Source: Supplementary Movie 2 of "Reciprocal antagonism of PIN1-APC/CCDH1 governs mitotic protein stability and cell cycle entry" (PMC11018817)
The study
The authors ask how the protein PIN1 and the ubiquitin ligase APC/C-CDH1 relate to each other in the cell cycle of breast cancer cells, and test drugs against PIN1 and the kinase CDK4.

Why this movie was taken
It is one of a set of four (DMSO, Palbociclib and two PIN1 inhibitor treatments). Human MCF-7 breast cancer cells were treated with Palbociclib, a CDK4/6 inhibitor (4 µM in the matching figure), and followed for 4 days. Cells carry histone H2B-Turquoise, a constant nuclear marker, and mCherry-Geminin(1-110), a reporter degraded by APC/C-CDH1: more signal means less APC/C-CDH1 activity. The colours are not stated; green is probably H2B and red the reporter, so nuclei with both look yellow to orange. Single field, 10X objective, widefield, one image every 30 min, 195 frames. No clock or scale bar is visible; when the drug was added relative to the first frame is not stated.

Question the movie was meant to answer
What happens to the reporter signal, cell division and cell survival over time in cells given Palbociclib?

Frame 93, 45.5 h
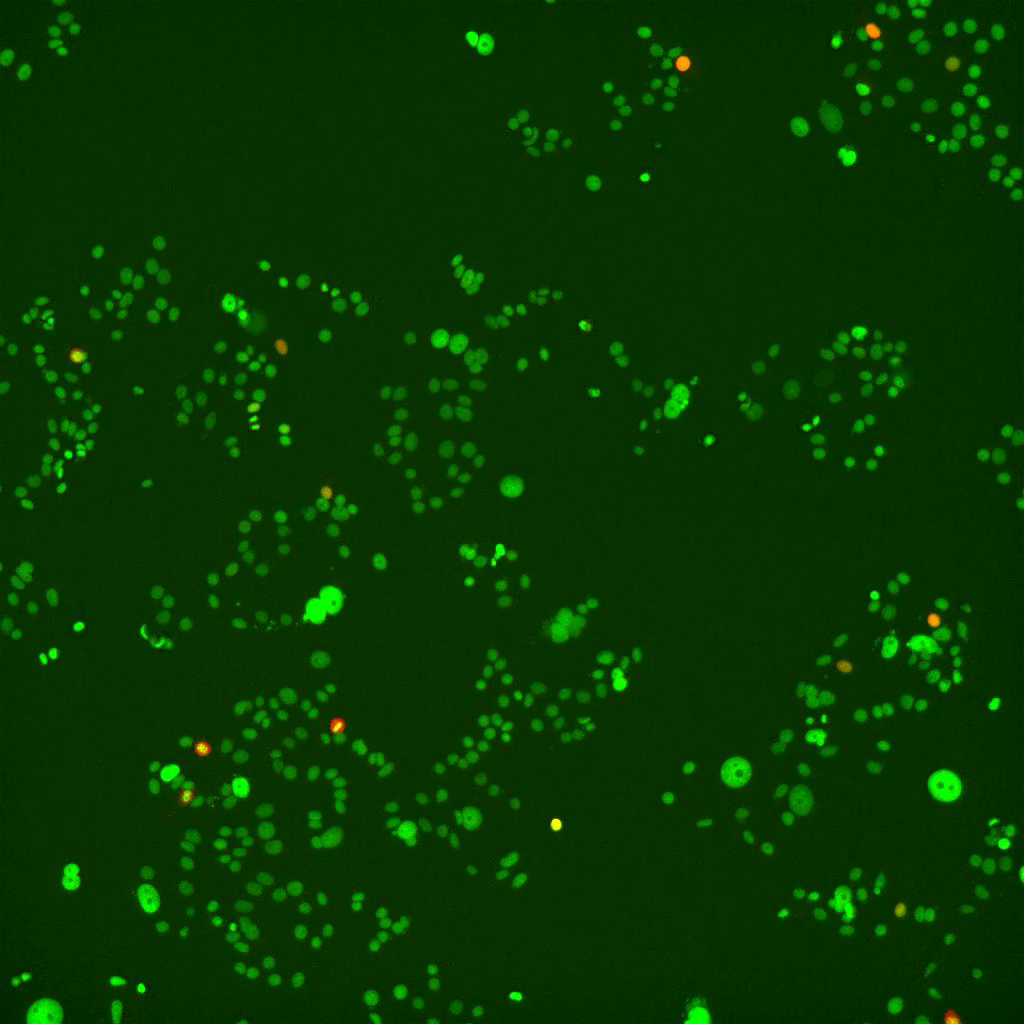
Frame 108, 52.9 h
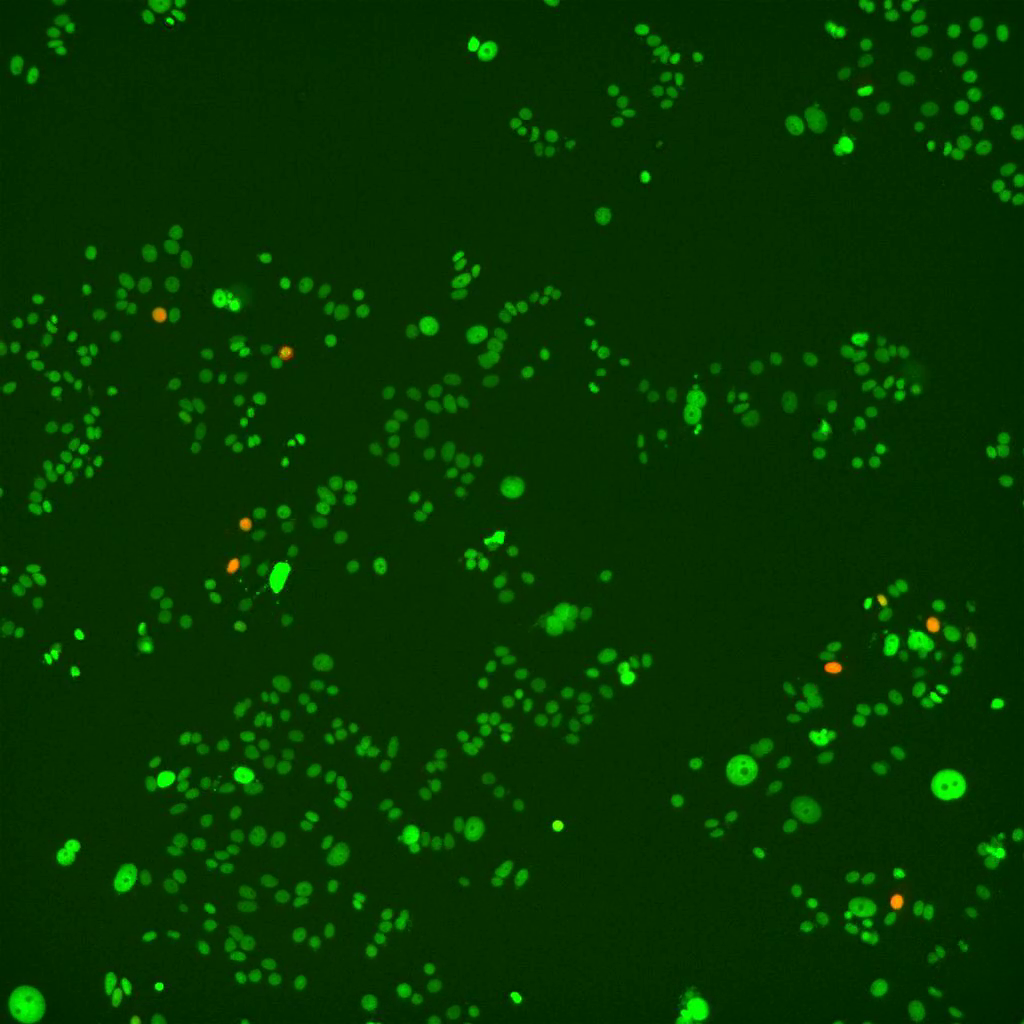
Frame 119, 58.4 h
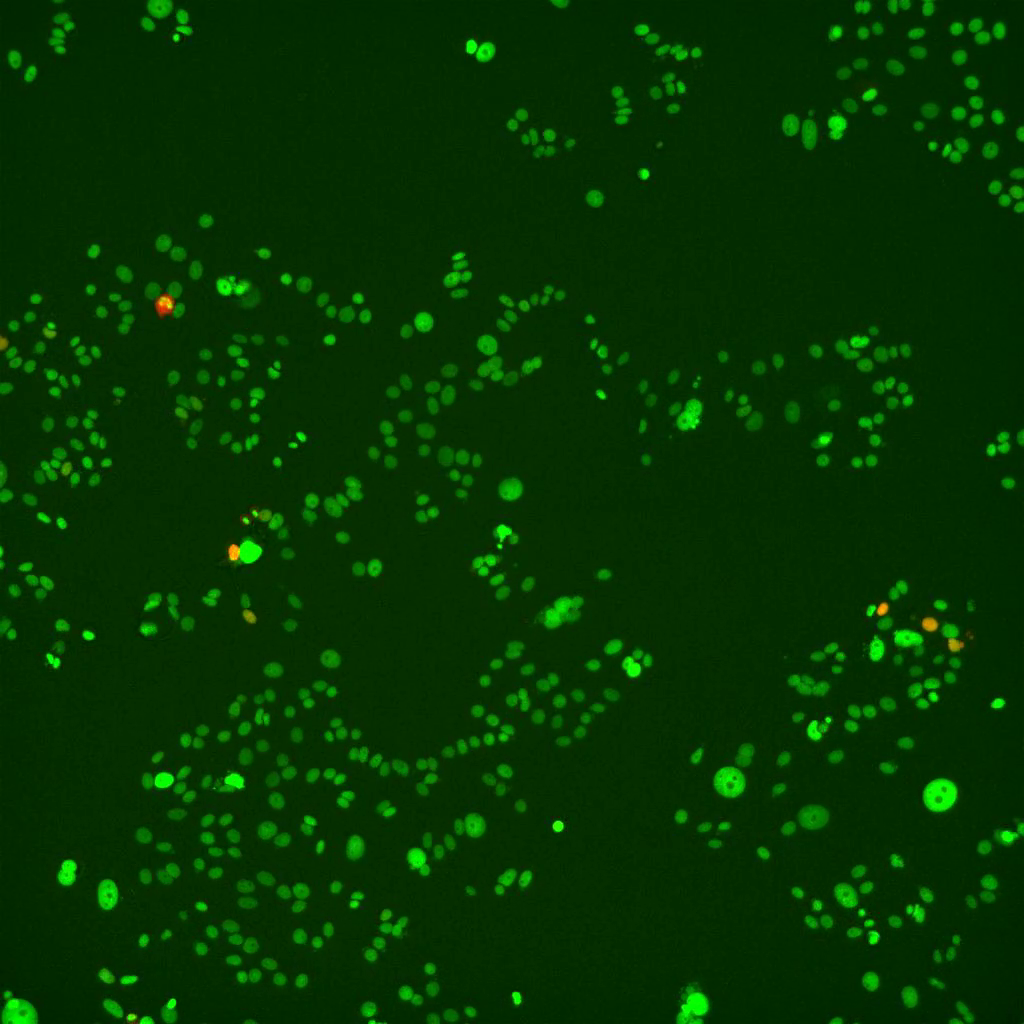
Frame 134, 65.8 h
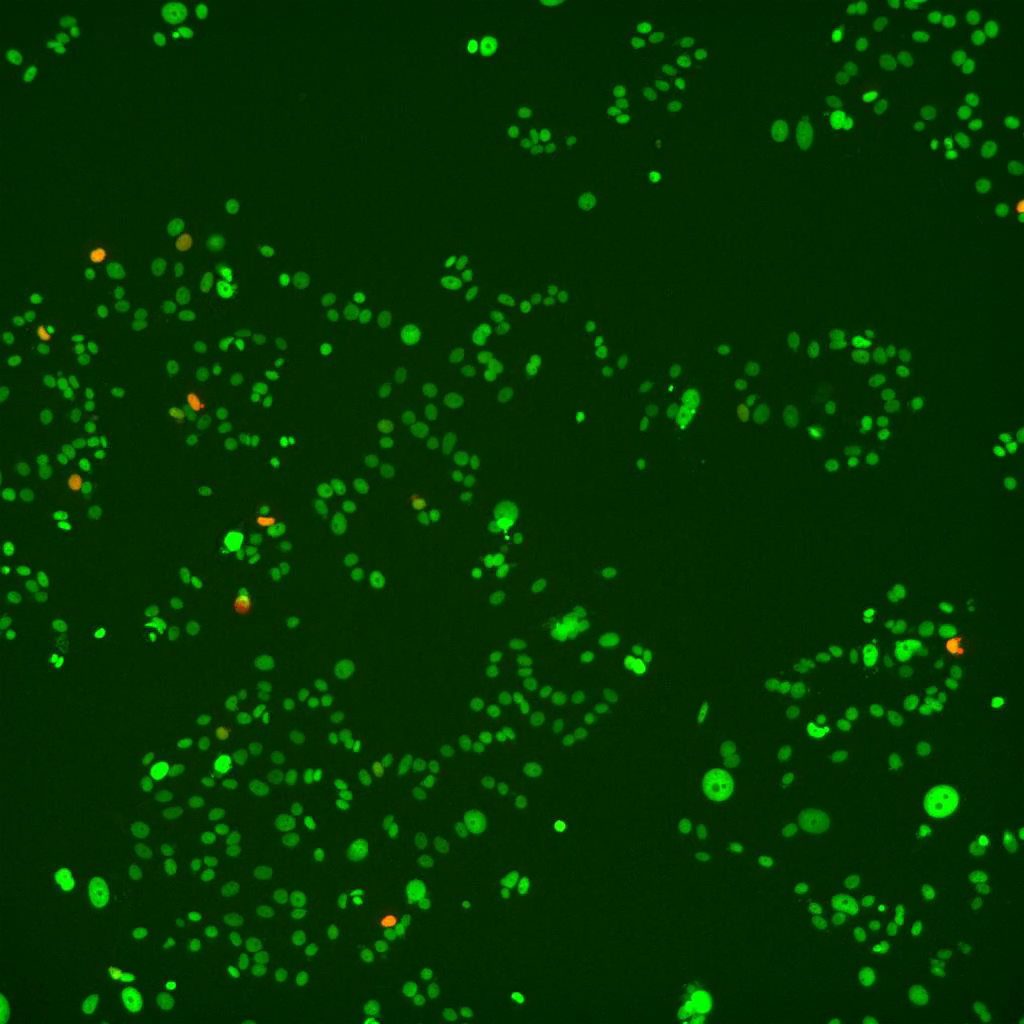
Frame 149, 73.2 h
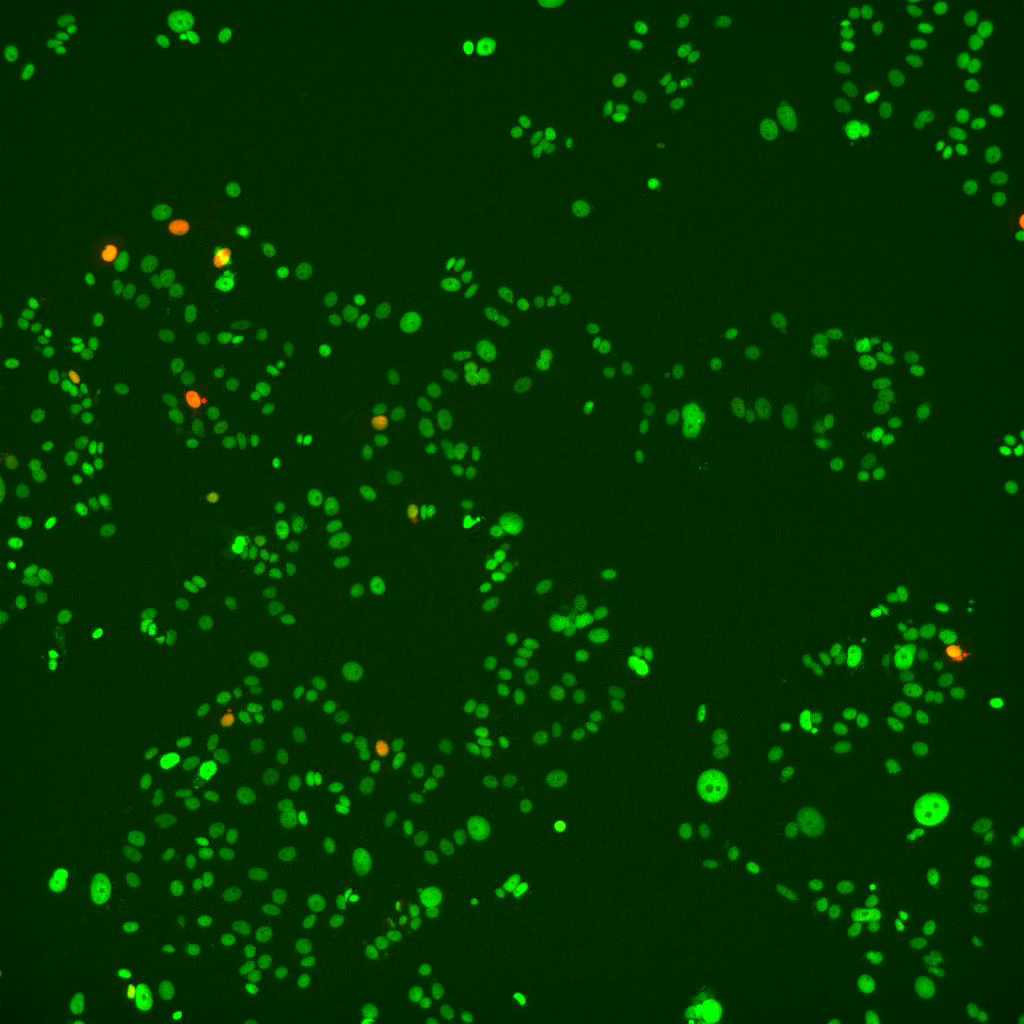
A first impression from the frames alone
Cells that escape Palbociclib take longer to get from first Geminin to mitosis, with a late example near 20 h. Before drug, the arc cells go from faint reporter (about 2.5 h) to metaphase (9.4 h) in roughly 7-9 h. After the arrest, the first leakers take about 10-13 h. Two later ones (faint about 53 to mitosis 65.8 h; faint about 59.9 to mitosis 72.7 h) take about 13 h, and one lower-centre escapee is faint by 65.8 h but does not enter mitosis until 86.1 h. The timings are seen in frames, but only in a handful of cells. Inference: the arrest is not neutral. Cells held longer in G1, and grown larger, may replicate or pass G2 more slowly because of low licensing, replication stress, dilute factors or weak CDK2 drive. If S/G2 length rises with prior arrest time, a single cell's delay would record how long it was held.

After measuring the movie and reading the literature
Palbociclib lengthens S/G2 even without prior arrest
In one movie, breast cancer cells that still divide on Palbociclib take about 2 to 4 hours longer from first replication-phase reporter to division, and this includes cells that were not first held for long, so a long arrest is not needed for the delay, although a weaker effect of arrest time cannot be excluded.

Two limits come first. There is one Palbociclib field, and only the late cells were checked by eye. The direct test of cause, separating S from G2 with a replication marker, cannot be done with these movies.

Cells that slip past Palbociclib do take longer from first Geminin reporter to mitosis. Before drug the interval is about 10 h (n=98), and DMSO stays at 10-11 h for four days. Among late escapees, 21 eye-checked divisions have a median of 12.9 h, though only 7 exceed the DMSO 90th percentile. The reader's lower-centre cell is real, at about 20 h.

A long arrest is not needed for the delay. The background jump at frame 51 in all four movies matches drug addition after 24 h of filming in Fig. 5c. All 23 tracked cells turning on in frames 51-70 were at or above the DMSO median, with a median of 14.3 h, after a near-normal G1 of 9.9 h. Cells held for 18-45 h were less slowed. Cells already in S/G2 when drug arrived were stretched as a group (p=0.017), but the controls in single time bins are too few to show when this begins.

Several measurements go the other way. Over all Palbociclib cells, G1 and S/G2 correlate (rho=0.20, p=0.025), and DMSO cells with a G1 of 12-22 h take 12.9 h, the same as late escapees. In the 12 late cells with an accepted birth the correlation is weak (rho=0.24, p=0.45), but it rises if doubtful or undivided cells are added. So a modest cost of waiting may explain the late cells, while it does not explain the larger delay just after drug. The idea that one cell's delay records its hold time is not supported.

That the drug itself slows S/G2 is my best inference, at about 55%. Lower CDK drive or fewer origins are untested mechanisms.

The main fact is already in the paper: Supplementary Fig. 6j shows longer S/G2/M with Palbociclib, about 16.5 against 12.5 h, from about five cells. Related work finds replication trouble after washout in RPE1 and fewer fired origins in pRb-deficient lines, but no S or G2/M change in resistant MCF-7 at 1 uM. What is left is small: the split by entry time. Adding drug to cells of known S-phase age, with PCNA and several doses, would test it.

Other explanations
1. Long G1 or arrest slows the next S/G2 (the reader's). About 20% as the main cause; it may still explain the modest delay of LATE cells.
For: DMSO G1 of 12-22 h gives 12.9 h (n=65); DMSO rho=0.11 overall (p=0.002), 0.56 (n=27) and 0.30 (n=60) in two windows; likely sisters #6 and #17, held 23 and 34 h, took 10.9 and 12.4 h. Licensing loss is published (PMC8922273).
Against: in 12 late cells with accepted birth and mitosis, rho=0.24, p=0.45; with the censored and the failed cell, rho=0.38, p=0.18. I had left out #26 (20.3 h) because its birth was unclear; with the automatic birth it raises rho to about 0.33 (hand arithmetic). #7 and #15 were left out for the same reason. DMSO G1 above 22 h (n=17) gives 10.9 h. The group with no long hold is the most delayed.

2. Selection of slow cells. About 12%. Explains the 17.8 h among divisions at frames 90-112, but not the DMSO-matched shift by onset.

3. Medium change, density or light. About 5%. DMSO had the same change and stayed flat.

4. Tracking error in the unchecked early group. About 4%. The same code gives flat DMSO.

5. Larger nuclei are slower. About 2%. Opposite sign in late cells (rho=-0.66, p=0.003, uncurated).

6. Bleaching, clipping or threshold. About 2%. Three thresholds agree; bleaching was not measured separately.

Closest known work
Nearest: PMC11018817 (source, opened), Supp. Fig. 6j: same cells, drug and measure. Left as new: only the split by time of entry relative to drug, and the test against prior G1.

PMC8922273 (opened, passages): RPE1, palbociclib arrest of days then washout; lower MCM and replisome proteins, S/G2 failure. Same idea as the reader's; differs in washout and cell line.

PMC10341899 (opened, passages): palbociclib lowers origin firing and DNA synthesis in pRb-deficient lines without arrest. Closest to an arrest-free effect; no live S/G2 timing, not MCF-7.

PMC12747521 (opened, passages): resistant MCF-7 under continuous 1 uM have longer G1 'without affecting the duration of the S and G2/M phases'. This goes against a general drug effect; dose and cell history differ.

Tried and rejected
Hold time against S/G2 in late cells: not significant, low power (n=12). Nuclear area: opposite sign. G1 length in DMSO: a real but weak, non-monotonic relation, kept as evidence for the rival. Binning by division time: rejected because it selects slow cells. Three of 18 automatic late entries rejected by eye. First segmentation run timed out.

Corrected from my first version: #7 was not among the 12 cells; the overall correlations and the omission of #26 were not reported; the pre-drug effect was stated too strongly.

